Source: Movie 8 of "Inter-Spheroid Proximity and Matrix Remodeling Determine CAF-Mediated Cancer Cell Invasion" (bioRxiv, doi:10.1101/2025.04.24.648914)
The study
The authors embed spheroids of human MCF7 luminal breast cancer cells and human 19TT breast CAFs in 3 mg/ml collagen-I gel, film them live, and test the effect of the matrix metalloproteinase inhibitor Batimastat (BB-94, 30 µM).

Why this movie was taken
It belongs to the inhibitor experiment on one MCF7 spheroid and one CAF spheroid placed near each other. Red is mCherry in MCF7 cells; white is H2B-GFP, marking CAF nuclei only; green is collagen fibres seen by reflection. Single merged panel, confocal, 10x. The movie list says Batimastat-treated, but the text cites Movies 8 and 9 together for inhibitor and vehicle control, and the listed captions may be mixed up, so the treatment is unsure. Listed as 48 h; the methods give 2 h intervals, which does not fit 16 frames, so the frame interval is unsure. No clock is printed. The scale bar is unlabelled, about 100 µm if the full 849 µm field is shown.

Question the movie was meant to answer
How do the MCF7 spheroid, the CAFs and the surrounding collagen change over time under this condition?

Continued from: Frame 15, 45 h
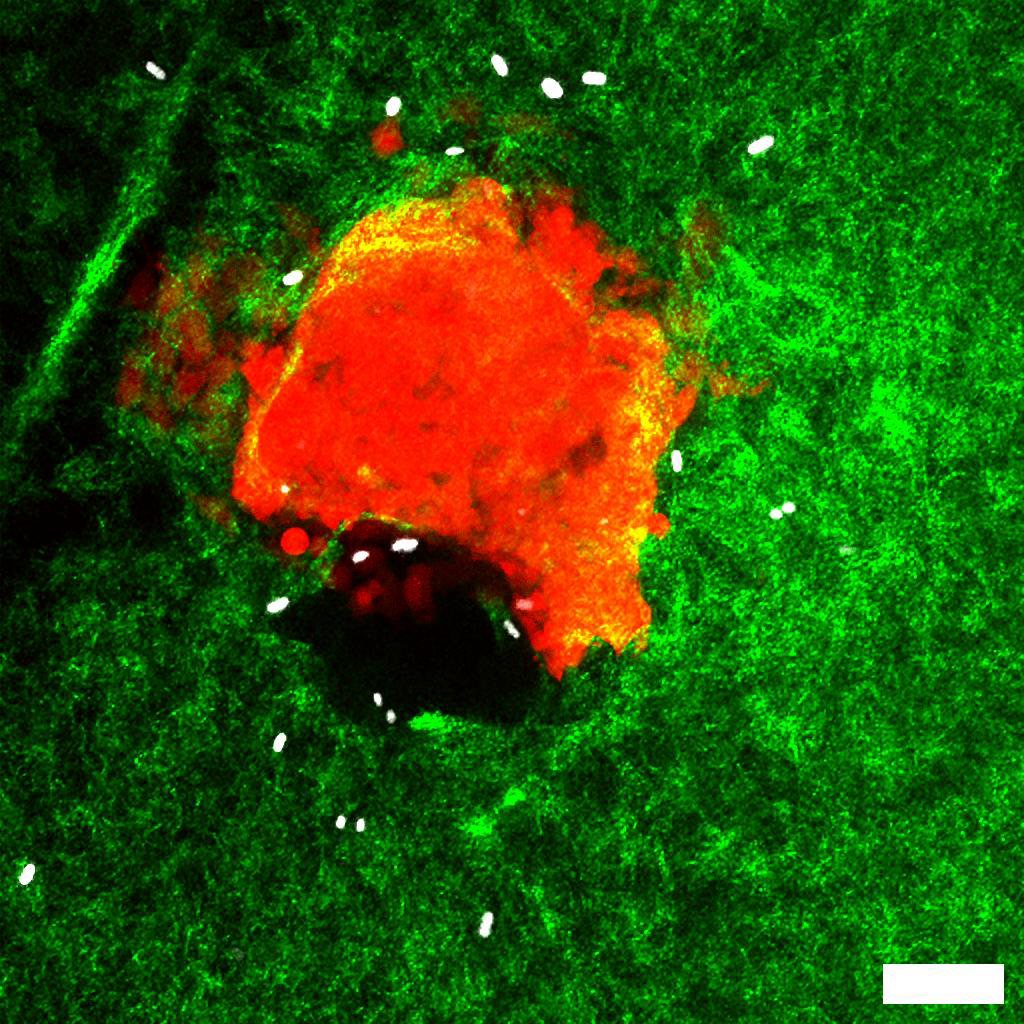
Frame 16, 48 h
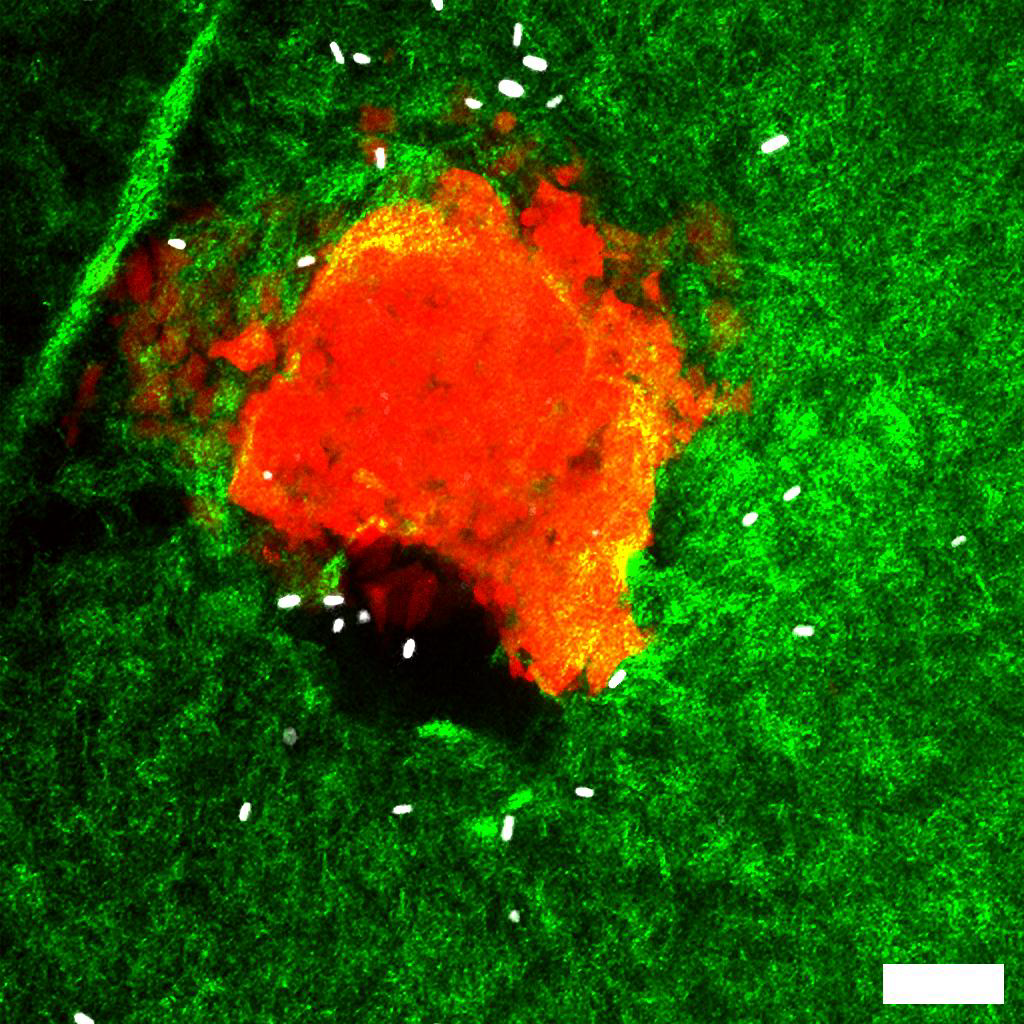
The MCF7 cells keep moving outward, and some now take the elongated shapes expected of cells gripping a substrate. On the flank that thinned into a field of dispersed cells, faint mCherry-positive cells lie about 40 µm farther out, one stretched parallel to the thick collagen bundle, so contact guidance is plausible. The collagen band along that margin is less continuous and a tapered lobe pokes through its line; fibre displacement, proteolysis or a focal shift could explain this. Over the void, rounded MCF7 cells become tapered, with CAF nuclei nearby. The corner front advances about 10 µm relative to the gel, and a CAF now sits at its edge, where it could be pulling.

One close CAF pair separates from about 10 to 40 µm, supporting division. The isolated round MCF7 cell is gone, leaving dim signal; it may have spread, joined the mass, died or left focus.

The extent of this invasion does not show that metalloproteinases were active. In squamous carcinoma models, proteolysis favoured wide strands but had little effect on how far cells invaded (PMC9998089), and here the void and CAF-displaced fibres also offer space.

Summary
CAFs and MCF7 cells are coupled through collagen: CAF traction carries force between the spheroids, and migrating CAFs can alter the matrix MCF7 cells later enter. At 0 h both spheroids are compact in a mostly random mesh. By 6 h the CAFs have drawn collagen into bundles and pulled the still-smooth MCF7 spheroid toward them, while the first CAFs leave. By 13 h many CAFs have dispersed and the remaining cluster nearly touches the MCF7 cells, leaving a collagen-poor void. CAF nuclei lie within the MCF7 outline by 19 h; modest recoil of the gel beyond the widening void suggests tearing or lost anchorage, while the opposite MCF7 edge begins to spread. By 26 h the MCF7 mass is lobed and ragged. MCF7 cells extend a first projection into collagen at 32 h, appear on several sides by 35-38 h and form dispersed fields by 45-48 h. Invasion thus follows CAF traction, contact and dispersal, but the movie cannot prove that CAFs caused it. Event order is firmer than the times, because the frame interval is uncertain.

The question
The movie answers how the system changes clearly, but the treatment effect not at all. CAFs contract the gel and then disperse (6-13 h). MCF7 cells deform passively, reshape as a group (19-26 h), then spread and invade (32-48 h). Collagen gains bundles, opens into a void and becomes denser in places. Movie 3, closely spaced spheroids with no inhibitor listed, shows a similar sequence: the MCF7 spheroid is drawn out, the CAFs reach it and a large void opens by 15-19 h. The void therefore needs no drug. Movie 9, captioned a heterospheroid, actually shows two separate spheroids and is the likely partner. Its spheroids start about 245 µm apart, against 80 µm here, with about twice the CAF nuclear area, and no large void opens, so spacing and CAF number would confound even a correctly labelled comparison. If Batimastat was present and active, this invasion did not require the proteolysis it blocks; if this is vehicle, it shows what untreated cells do. Whether cancer cells follow CAF-made tracks is answered only partly: CAF nuclei accompany the 32 h strand and some 38 h patches, but no continuous track is resolved.

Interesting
First, much MCF7 dispersal (38-48 h) follows the departure of most CAF nuclei from the mass, so CAFs may prime matrix or cancer cells rather than lead continuously. But in Movie 9 MCF7 cells leave by the third frame, with the nearest CAF nucleus still about 200 µm away, so CAF contact is not always required. The order here is fairly sure, the cause is not; ablating CAFs at about 26 h and imaging in 3D would test it.

Second, a dense, round MCF7 core persists among loosening lobes, its border blurring at 32 h but distinct again by 38 h. Core cells may keep stronger junctions, or the core may simply be thicker. Confidence is moderate; E-cadherin imaging with z-stacks would distinguish these.

Third, a faint collagen band present at 0 h beside the spheroid brightens gradually, then jumps by about half between 29 and 32 h, when CAF nuclei lie beside it and before many MCF7 cells reach that flank. It is a thick bundle by 48 h, with MCF7 cells stretched parallel. CAFs may reinforce existing structure into a guidance path. Brightening is clear unless local focus shifted; guidance is tentative. Bead tracking, myosin inhibition and laser-cutting the bundle would test this.

